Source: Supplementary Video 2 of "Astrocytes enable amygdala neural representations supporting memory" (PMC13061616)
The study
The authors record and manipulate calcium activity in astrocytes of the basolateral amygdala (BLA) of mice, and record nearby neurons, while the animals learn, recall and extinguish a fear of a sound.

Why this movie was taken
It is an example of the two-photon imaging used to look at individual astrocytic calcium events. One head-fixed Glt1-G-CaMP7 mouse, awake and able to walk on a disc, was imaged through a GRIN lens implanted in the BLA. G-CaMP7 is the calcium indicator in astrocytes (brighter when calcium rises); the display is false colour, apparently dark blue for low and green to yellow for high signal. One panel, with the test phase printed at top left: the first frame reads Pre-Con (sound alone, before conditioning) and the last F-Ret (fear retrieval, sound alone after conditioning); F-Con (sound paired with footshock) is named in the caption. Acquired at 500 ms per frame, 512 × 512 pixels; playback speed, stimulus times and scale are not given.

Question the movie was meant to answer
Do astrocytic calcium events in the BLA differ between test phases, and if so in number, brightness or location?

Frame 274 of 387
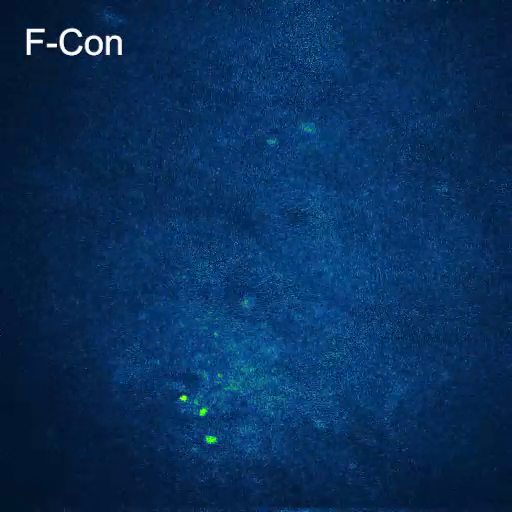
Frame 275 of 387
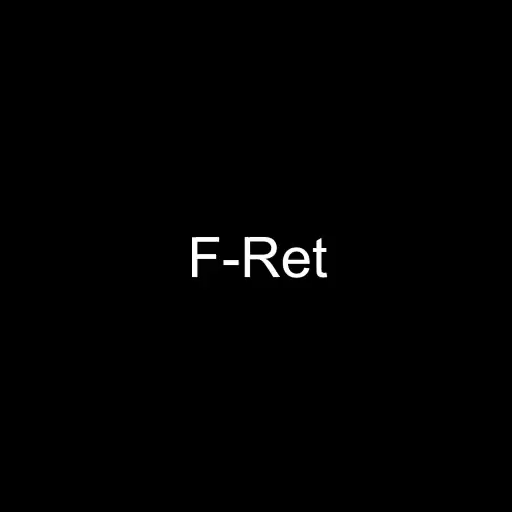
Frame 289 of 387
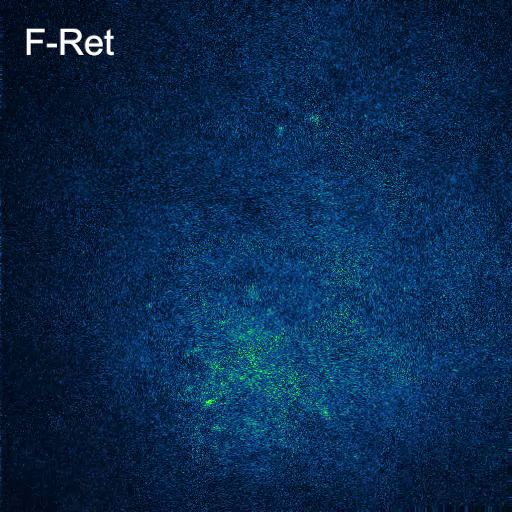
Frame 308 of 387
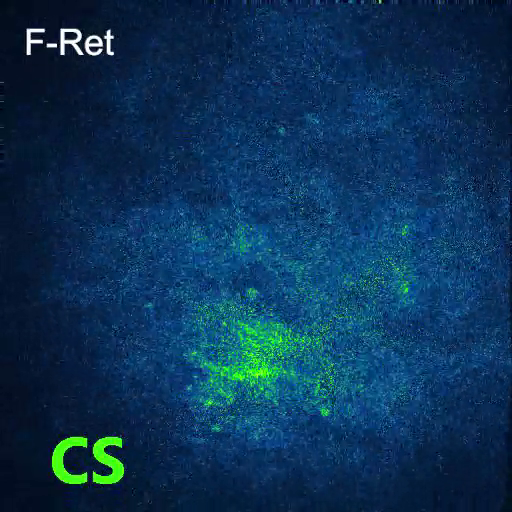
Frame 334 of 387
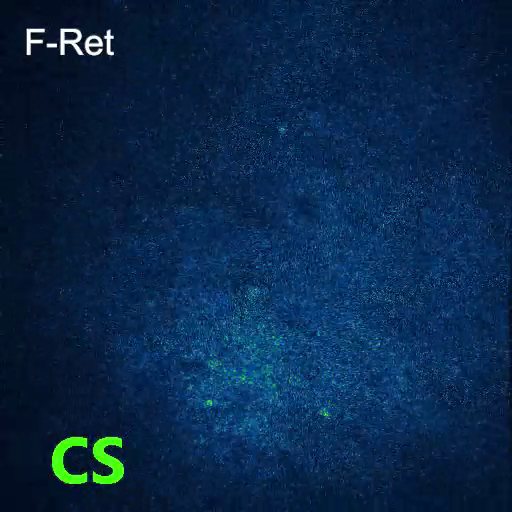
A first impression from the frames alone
After conditioning, the same tone is followed by a prompt astrocyte calcium rise. Seen: G-CaMP7 signal is near baseline when the CS mark appears around frame 300-302, and by frame 308 it is clearly raised in the main patch, above the dark gap and in the flank. The notes put onset at about 1.5-2 s (at 500 ms per frame), with about 50% in the patch and 20% elsewhere. The Pre-Con tone was followed only by a rise of about 5% over much of the tissue, about 8 s in. Known: noradrenaline and glutamate both raise astrocyte calcium. Inference: the tone reaches these cells faster and more strongly once it predicts danger, so the astrocyte response carries learned threat and not just sound. Sensitisation, startle, walking, and the dimmer Pre-Con recording are not excluded.

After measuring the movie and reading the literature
Learned fear sound triggers amygdala astrocyte calcium rise
In the one mouse and one trial shown, a sound heard after it had been paired with shock was followed within about two seconds by a wide rise in astrocyte calcium in the amygdala; this is real, and it is a main result the paper already reports from more animals, with controls.

First the limits. The movie holds one mouse, one tone before conditioning and one after. It cannot show learning; that rests on the paper's other data. No unpaired or CS- group, and no walking or pupil record for this session, was found.

What is seen: a prompt rise after 1 of 1 retrieval tones and 0 of 1 tones before conditioning. The CS mark comes on at frame 301. The patch passes 3 SD from 1.5 s and peaks 48% up at 3.5 s; tissue above gains 35%, right flank 26%, top 20%. 394 of 418 tiles rise, unevenly. It is over by about 12-16 s, and nothing follows tone end. These are changes in display green, not true dF/F.

What went against: a small brightness step falls on the frame where the CS mark appears, 2-6% in some border regions, so onset in the top region cannot be trusted. After re-baselining past it the patch still rises 43%; even dividing by the left edge, which brightens with the event, leaves 30%. Five of 7 compact spots brighten too, so they are not a clean reference; two dim while their surroundings brighten. The field matches poorly between the two days, r=0.47. Set against this, lateral shift stays under 0.7 pixel, event-free windows in F-Con and F-Ret never move more than 5.2%, and the shock gives about +200%. The slow bump after the Pre-Con tone, up to 9% at 10-11 s, is within that recording's drift; a retrieval-sized rise inserted there shows at 30 SD.

The paper reports this directly. In 110 events from 6 mice the tone response is larger in early extinction than before conditioning, and this movie is cited for it. Not all events gain a response, and event number does not differ significantly between early extinction and extinction retrieval. Photometry mice trained without tone or without shock respond little, n=4 each. Supplementary Video 1 shows large rises in 2 of 2 high-fear phases and almost none at extinction retrieval.

So 'stronger' holds. 'Faster' does not: the small average Pre-Con response also starts promptly, and photometry responses peak at about 10-14 s. Movement and arousal may contribute, as calcium rises at movement onset and offset. The upstream transmitter is untested.

The nearest outside paper I opened, in auditory cortex, finds little astrocyte response at recall, 107%. Nothing new is left in the main claim.

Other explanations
1. Non-associative sensitisation by shock. Against: US/no-CS mice show a flat CS response (ED Fig. 2f, n=4, photometry). Untested in head-fixed mice. As main cause 0.05.
2. Startle, walking or arousal. For: in E-Ext astrocyte calcium rises at both movement onset and offset (ED Fig. 1g). Against: F-Ret shifts stay <0.7 px, but that is not a body record. Hard to separate from fear itself. Partial contributor 0.4; sole cause 0.1.
3. Motion, focus or gain. For: a 2-6% brightness step on the CS frame in some border regions and 5 of 7 spots brighten. Against: the rise is 43% after re-baselining past the step, 30% after dividing by the edge, 2 spots dim, the tile map is uneven, the course transient. Axial motion not strictly excluded. 0.03.
4. Pre-Con plane dimmer or different so a response was missed. For: r=0.47 field match. Against: an injected rise is seen at 30 SD. As sole reason for the difference 0.07.
5. Coincident spontaneous event. Against: no excursion above 8.9% outside the events, but only about 3 minutes were seen in all. 0.05.

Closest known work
PMC13061616 (source, opened in passages): the same result, with 6 two-photon mice and controls. Nothing is left as new in the main claim.
PMC6981284 (Oe 2020, opened in passages): nearest outside work; two-photon astrocyte calcium in head-fixed cued fear conditioning with sound-only recall. Differs: auditory cortex, shock responses shrink over trials, recall value only 107.3%.
PMC12675280 (Dewa 2025, opened in passages): amygdala noradrenaline and astrocyte cAMP/calcium photometry in contextual fear; prolonged noradrenaline and rising cAMP at recall. Differs: no tone, no two-photon cell imaging.
PMC9181030 (abstract only): chemogenetic activation of BLA astrocytes, not a cue-evoked recording.

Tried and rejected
First registration script failed on a library argument; rerun. Repeated frames, shift, gain, saturation and spontaneous excursions were tested and do not explain the rise. The step on the CS frame is real but too small. That Pre-Con hides a similar rise: rejected by injection. The Pre-Con rise of about 5% 'about 8 s in' as a tone response: not accepted, within drift. Compact spots as a clean calcium-insensitive reference: not usable, only 2 of 7 dim. Colour-map inversion failed because blue and red fold at high signal, so no true dF/F.

